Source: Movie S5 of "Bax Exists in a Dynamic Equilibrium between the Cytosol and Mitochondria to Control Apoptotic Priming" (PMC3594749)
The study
The authors use live spinning-disk confocal imaging, with photobleaching and photoactivation, to follow where Bax, a Bcl-2 family protein, is located in living cells (cytosol or mitochondria), and test how survival signals from cell adhesion affect this.

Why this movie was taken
It follows one labelled pool of normal (wild-type) Bax. Mouse mammary epithelial cells (MECs) transiently express paGFP-Bax, Bax fused to a GFP that fluoresces strongly only after violet light. One region was photoactivated at 405 nm; 15 min later the same region was photobleached at 488 nm and imaging continued for 10 min. Single greyscale panel; brightness reports activated paGFP-Bax. No mitochondrial marker is shown, and the paper does not identify the bright spots present in the first frame. Images in such experiments were taken every 30 s; the 50 frames would fit 15 min plus 10 min, but no clock or scale bar is printed.

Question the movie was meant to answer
Where in the cell is the fluorescent Bax after photoactivation and after photobleaching, and does its distribution change over time?

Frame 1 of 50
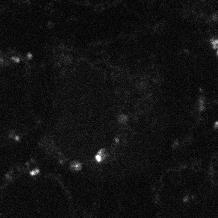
The living mammary epithelial cells here carry Bax in a form that can hardly be seen yet, because paGFP fluoresces strongly only after violet light. From other work, Bax in healthy, adherent cells is mostly a soluble cytosolic protein, with a smaller share on the mitochondrial outer membrane and constant exchange between the two. Some studies find that the survival protein Bcl-xL helps return Bax to the cytosol [PMC5864878], while others suggest the two stabilise each other on mitochondria [PMC9613888]. Reduced survival signalling slows Bax's return and lets it build up on mitochondria [PMC9613888], where fully activated Bax can assemble pores that release cytochrome c and commit the cell to death.

Photoactivation will tag one pool of Bax. Soluble molecules should spread through the cytoplasm within seconds, whereas molecules held on mitochondria should stay put unless they exchange. Bleaching the same region later will test which labelled Bax is still mobile and which persists elsewhere.

The frame fits a cell before activation: there is no bright cytosolic glow, only a faint grainy texture around a large, smooth, darker area that is probably the nucleus, with bright puncta lined along its lower edge. Neighbours have similar grainy rims and puncta, so this is probably mostly autofluorescence of mitochondria and lysosomes, and cannot be read as mitochondrial Bax. The darkness says nothing about how much Bax is present or where it is.

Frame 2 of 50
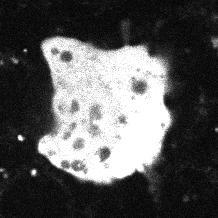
Violet light has switched on the paGFP-Bax, and the labelled molecules already fill one whole cell out to its edges and protrusions. A pool this widespread fits mostly soluble Bax diffusing through the cytosol within one frame interval, probably about 30 s. However, the activated region is not marked, so direct activation of much of the cell could contribute. The stronger signal on one side may reflect that site or simply thicker cytoplasm. Neighbouring cells stay dark, presumably because they express little or no construct in this transient transfection.

The darkest round compartments exclude Bax and are probably vacuoles or endolysosomes. Several lie at or close to puncta seen before activation, which favours autofluorescent vesicle contents over early Bax signal there. The smooth area that those puncta bordered, probably the nucleus, is now filled only slightly less brightly than the cytoplasm beside it. The fusion protein may therefore reach the nucleus, or labelled cytoplasm above and below may contribute. A cluster of paler, irregular holes inside that area is more likely nucleoli than vacuoles. Much of the signal is saturated, so mitochondrial Bax could be hidden beneath the diffuse pool.

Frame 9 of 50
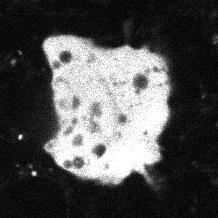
The labelled Bax stays in a diffuse, cytosol-like pool over roughly three and a half minutes, with no bright network or clusters to suggest Bax building up on mitochondria. Some mitochondrial Bax could still be hidden under the strong cytosolic signal. The stronger side persists, although its saturated area shrinks. Soluble Bax should even out within seconds, so this lasting difference favours thicker cytoplasm there over a leftover activation site. The gradual dimming across the cell is probably bleaching by imaging light and need not mean that Bax is lost.

The cell remains active, without obvious apoptotic blebbing or collapse: one rounded lobe draws back into a pointed corner, and the opposite lower margin retracts around a narrow process. Large Bax-excluding vacuoles persist while smaller ones shift. One vacuole holds a bright speck through several time points, supporting the idea that some puncta are vesicle contents rather than mitochondrial Bax.

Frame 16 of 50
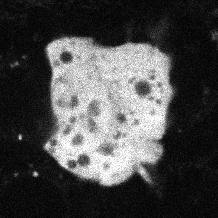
The labelled Bax stays a soluble-looking, cell-wide pool about seven minutes after activation. This reading is firmer now because dimming, still probably bleaching by imaging light, has removed most of the saturation that could have hidden structure. No threads or clusters emerge from the cytosolic signal, so any mitochondrial share is probably small or too faint to resolve. The once-saturated side is now only modestly brighter than the rest, consistent with uneven cell thickness.

The cell keeps remodelling its edge. A rounded lobe spreads beside the narrow process, and its weaker Bax signal fits a thin lamella. The adjacent lower margin fills out and bulges, partly reversing the earlier retraction. These are local, non-blebbing movements of a living cell, probably driven by actin.

Small Bax-excluding vesicles gather around the large vacuole near the opposite upper margin. Another vacuole abruptly turns paler and broader between frames 13 and 14, probably by shifting out of focus or changing shape rather than by taking in Bax.

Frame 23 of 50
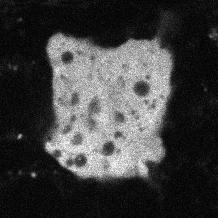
The labelled Bax remains a smooth, cytosol-like pool about ten and a half minutes after activation, still with no threads or clusters to suggest accumulation on mitochondria. Its signal fades gradually across the whole cell, as expected from imaging-light bleaching. The evenness now extends over nearly the full cell, so the earlier bright side looks even less like a retained pool.

One Bax-excluding vacuole near the lower margin, probably the one that turned pale earlier, becomes dark, round and compact by frame 21. This reversal supports a focus or shape change rather than Bax entering it. The small vesicles around the large vacuole disperse, probably carried by cytoskeletal transport.

The cell edge keeps remodelling: the lower bulge draws back to a nearly straight margin, and the narrow process shortens into a thick stub by frame 22, leaving a faint tail. At the opposite upper corner, a dim veil linked to the cell is probably a thin or out-of-focus lamella. No apoptotic blebbing appears.

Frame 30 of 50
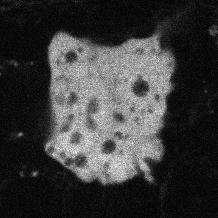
The labelled Bax still behaves as one soluble, cell-wide pool about 14 minutes after activation, with no threads or clusters emerging as the signal slowly dims. No local loss of signal marks the planned photobleach, so it has probably not happened yet. The side that was brightest after activation is level with the rest by frame 24. It levelled rather abruptly, which fits a change of cell thickness or focus better than slow spreading of a retained pool.

The shortened process pushes out again by frame 24, ending in a swollen tip about as bright as the cell body, so Bax-containing cytosol fills it. The stub was already this bright, so the cytosol may simply have been carried forward rather than newly delivered. The process then dims at frame 26, brightens again at frame 27 and looks beaded by frame 29, as if it also moves in and out of focus. The nearby lower margin bulges into rounded lobes separated by a notch. These are probably local actin-driven protrusions; they are somewhat bleb-like, but the cell is not shrinking or breaking up. At the opposite upper corner, the faint veil stretches into a longer, narrower streak.

The vacuoles still exclude Bax. A small vesicle comes to abut the large upper vacuole, but fusion cannot be established.

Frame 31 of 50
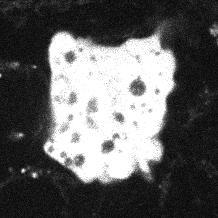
The labelled Bax still fills the whole cell as one soluble-looking pool, and its sudden brightening does not mean that more Bax has appeared. The signal jumps to near saturation in one frame, while the empty background and the puncta in unlabelled cells nearly double with it. A second activation could not brighten those, so a change of exposure, gain or display scaling explains the jump.

The timing, about 15 min, matches the planned bleach, but the bleach has probably not yet been applied. At the new scale the cell is close to the brightness that unbleached label would give, and no local dark patch shows. This is more likely the reference image taken just before it. Saturation again prevents any judgement of mitochondrial Bax or of a modest loss.

The cell itself changes little: its outline and Bax-excluding vacuoles persist, the narrow process looks slightly shorter, and the streak at the upper corner looks broader, partly because faint signal is now easier to see. There is no sign of collapse.

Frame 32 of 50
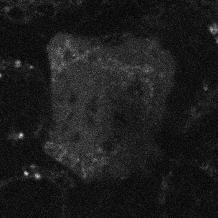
The labelled Bax loses about nine-tenths of its fluorescence across the cell in one frame, so the planned bleach falls here. Puncta outside the cell stay almost as bright, which argues against an exposure change. Bleaching destroys fluorescence, not the protein. If only one region was hit, a cell-wide loss means soluble Bax kept diffusing through the beam, strong support for one mobile cytosolic pool.

The faint remainder is uneven. The lower part opposite the pointed corner is back to about its level before activation, so its process and lobes can no longer be seen; this is probably the bleached region. Grains and short threads stand out near the upper and pointed-corner margins, bordering a smooth area that is probably the nucleus. That layout, and similar grains and networks uncovered by bleaching in GFP-Bax cells in other movies of this study, make mitochondria holding Bax the likeliest source. A weaker grainy rim was present before activation, however, so autofluorescence contributes, and no mitochondrial marker settles it. The likely nucleus keeps more signal than the depleted cytoplasm beside it, because it lay outside the beam or exchanges slowly. The surviving outline and faint vacuoles make cell rupture unlikely.

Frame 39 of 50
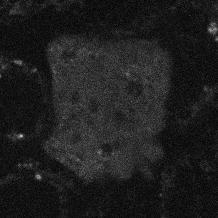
The Bax that escaped bleaching becomes a pale, nearly even pool again. Label largely refills the depleted lower part within one frame and is close to even by frame 35, about a minute and a half after the bleach, supporting this as the bleached region. The lobes reappear in place, so the cell had lost label at its edge rather than withdrawn it.

The grains near the upper margin fade more slowly. By frame 37 they are little stronger than the faint grainy rim seen before activation. Those near the pointed corner fade less and some remain. Meanwhile the whole-cell signal rises by about a fifth in the first minute, then levels off. Fading grains with a rising diffuse glow fit Bax leaving mitochondria for the cytosol, including mitochondria above or below this plane. However, simple mixing within the plane would not raise the total. Focus drift or GFP recovering from a reversible dark state, a known artefact of bleaching [PMC4169462], could also contribute, and no marker identifies the grains. Rapid refilling alone needs only diffusion of soluble Bax.

A bright speck persists beside the lower Bax-excluding vacuole, where a bright punctum lay before activation, so it is probably vesicle contents. The cell shows no apoptotic collapse.

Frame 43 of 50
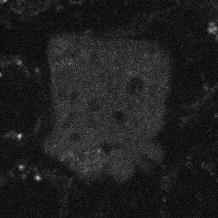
The surviving labelled Bax stays as one dim, nearly even pool about five and a half minutes after the bleach, with no network or growing clusters. Once soluble molecules have mixed, diffusion keeps redistributing them but has no gradient left to reveal, so this plateau is expected. The slow further dimming is probably imaging bleaching. The plateau gives no sign of net Bax build-up on mitochondria, although a small, steadily exchanging share would be hard to see at this signal level.

The margin below the pointed corner stays brighter and grainier than the rest, so the grainy signal has not vanished completely. Some of its specks persist over several frames while others shift, so they are more than noise. They could be vesicles with their own fluorescence, like the puncta seen there before activation, or mitochondria holding a little Bax.

The vacuole in the upper corner above the pointed corner becomes harder to see while a central one sharpens, probably through small movements or focus. The lower lobes reshape modestly without spreading blebbing or collapse. Outside the labelled cell, puncta rearrange while the surrounding cytoplasm stays dark, consistent with autofluorescent vesicles moving in unlabelled neighbours.

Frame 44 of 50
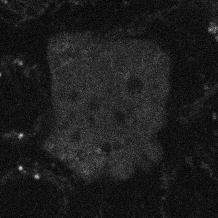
The labelled Bax does not visibly redistribute over this single interval, about six minutes after the bleach. It remains a dim, nearly even, cell-wide pool, as expected for soluble molecules that have already mixed, with no sign of net build-up on mitochondria. The margin below the pointed corner stays brighter and grainier. Its individual specks vary in strength, but the pattern partly repeats from earlier frames, so real structures underlie it. Autofluorescent vesicles or a little mitochondrial Bax could produce this, and neither reading shows slow exchange. A faint thread in the upper corner above the pointed corner lies among earlier grains there and may likewise be a real structure, though its identity is unknown.

The large, central and lower vacuoles still exclude Bax, and the speck beside the lower one persists, again fitting vesicle contents. The lobes and cell outline hold their form without apoptotic collapse. In the dark neighbours, small puncta shift slightly beside brighter ones, consistent with ordinary vesicle movement that does not depend on labelled Bax.

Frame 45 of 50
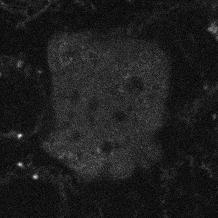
The surviving labelled Bax stays a soluble-looking, cell-wide pool about six and a half minutes after the bleach, with no visible net movement onto mitochondria. Its signal remains low and nearly even, as expected once diffusion has mixed it, though a small, steadily exchanging mitochondrial share could still be hidden.

The faint thread in the upper corner above the pointed corner is still present and now curves beside the vacuole there, so it is probably a real structure rather than noise. It could be a mitochondrion holding a little Bax, an autofluorescent organelle or cytoplasm squeezed against the vacuole; nothing here decides. Specks below the pointed corner recur along the margin while their pattern shifts, which fits vesicles or mitochondria moving slightly. The vacuoles still exclude Bax, and the lower one keeps its adjacent speck.

In the unlabelled surroundings, one bright punctum shifts while those on either side barely move. That independent movement fits a moving vesicle better than stage or focus drift. The labelled cell keeps its outline and lobes, without apoptotic collapse.

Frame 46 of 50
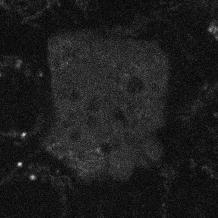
The surviving labelled Bax shows no visible net redistribution about seven minutes after the bleach. It remains a dim, nearly even pool throughout the cell, as expected for soluble Bax that has already mixed, with no network or growing clusters on mitochondria.

Along the margin below the pointed corner, some specks stay in nearly the same places across the interval, and one at the corner is slightly clearer, again arguing against pure noise. They could be slow vesicles or mitochondria holding a little Bax, and their persistence cannot show whether individual Bax molecules are exchanging. The speck beside the lower vacuole also stays put.

In the dark neighbouring area, two bright puncta shift in roughly opposite directions while the one between them stays still. Stage drift cannot do that, so these are probably vesicles moving independently. They have only wandered back and forth by small steps so far, so directed transport along the cytoskeleton is possible but not shown. The labelled cell keeps its vacuoles and lobes without apoptotic collapse.

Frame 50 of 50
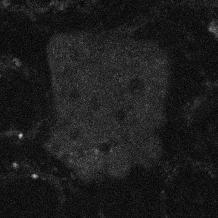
The surviving labelled Bax ends the movie as it has been since about frame 35: one dim, nearly even pool, now about nine minutes after the bleach, with no network or growing clusters. It has faded by roughly a quarter since then, probably through imaging bleaching. The grainy margin below the pointed corner persists to the end. Its specks recur in similar places with varying strength but do not grow, so they give no sign of Bax building up on mitochondria. The speck beside the lower vacuole persists, as expected for vesicle contents.

Outside the cell, a small punctum lies next to a larger one at frames 47 to 49 and is no longer separate at frame 50. These are probably moving vesicles; fusion is unproven. The labelled cell keeps its vacuoles and lobes without collapse.

Overall, the movie shows mostly mobile, diffuse Bax. The early fading of post-bleach grains into this pool fits Bax returning from mitochondria, as known from other cells [PMC5864878], but without a mitochondrial marker it cannot prove it.

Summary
Bax in healthy cells is known from other work to be mostly soluble and to visit mitochondria reversibly [PMC5864878, PMC9613888]. Photoactivation makes one pool visible. Taking 30 s per frame, the labelled Bax filled a whole mammary epithelial cell by frame 2 (about 0.5 min) and stayed diffuse, excluded from vacuoles, until about 15 min. Its slow dimming was probably imaging bleaching. Meanwhile the cell extended and retracted lobes and a narrow process filled with labelled cytosol. Frame 31 brightened about twofold, background and neighbouring puncta included, so exposure or display changed; it is probably the last image before the bleach. At frame 32 (about 15.5 min) about nine-tenths of the signal was gone, as expected if soluble Bax kept passing through the beam. A faint, uneven, partly grainy remainder was left. The depleted lower part largely refilled within one frame, the whole-cell signal rose by about a fifth within a minute, and the upper grains had mostly faded by frames 35 to 37 (about 17 to 18 min). The dim pool then stayed nearly even, fading by about a quarter to 24.5 min, without apoptotic collapse.

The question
Partly answered. After activation (frames 2 to 30), labelled Bax is mainly diffuse, with no visible shift to mitochondria. The bright pool could hide a small mitochondrial share. After bleaching, frame 32 shows a dim remainder, with grains and short threads near the upper and pointed-corner margins around a probable nucleus. These are likely mitochondria, since bleaching in other movies of this study uncovers similar patterns, though a weaker grainy rim was already present before activation. By frames 35 to 39 the signal is mostly diffuse; specks near the pointed corner persist to frame 50. This supports a mobile cytosolic pool. The fading upper grains and rising diffuse signal fit unbleached Bax leaving mitochondria for the cytosol. Focus drift or reversible GFP bleaching [PMC4169462] could contribute. Without a mitochondrial marker, a marked bleach region or unsaturated images, the movie cannot prove that return or give its rate.

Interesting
First, a smooth area ringed by puncta and grains in frame 1, and again by grains in frame 32, is probably the nucleus, and its paler, irregular holes are probably nucleoli. Diffuse Bax signal there is nearly as bright as in the cytoplasm. The fusion protein may enter the nucleus, or cytoplasm above and below may contribute. Moderate confidence in the nucleus, low in its Bax. A DNA dye with z-stacks, then bleaching only the nucleus, would test this.

Second, this cell contains many vacuoles outside that area. Several match bright puncta seen before activation, and specks persist beside or inside a few of them (frames 9, 44, 50). They may be macropinosomes or endolysosomes with autofluorescent contents, or a response to Bax expression or light. Exclusion of Bax is fairly certain; identity is not. Dextran uptake, LAMP1 labelling and cells expressing paGFP alone would help.

Third, the lower margin repeatedly forms rounded lobes and a process that shortens, regrows, dims and beads (frames 16 to 30). Actin-driven protrusion, local blebbing or weakening adhesion could explain this, and focus changes may add to it. The movement is clear, its cause is not. Actin and paxillin markers with myosin inhibition could separate these.

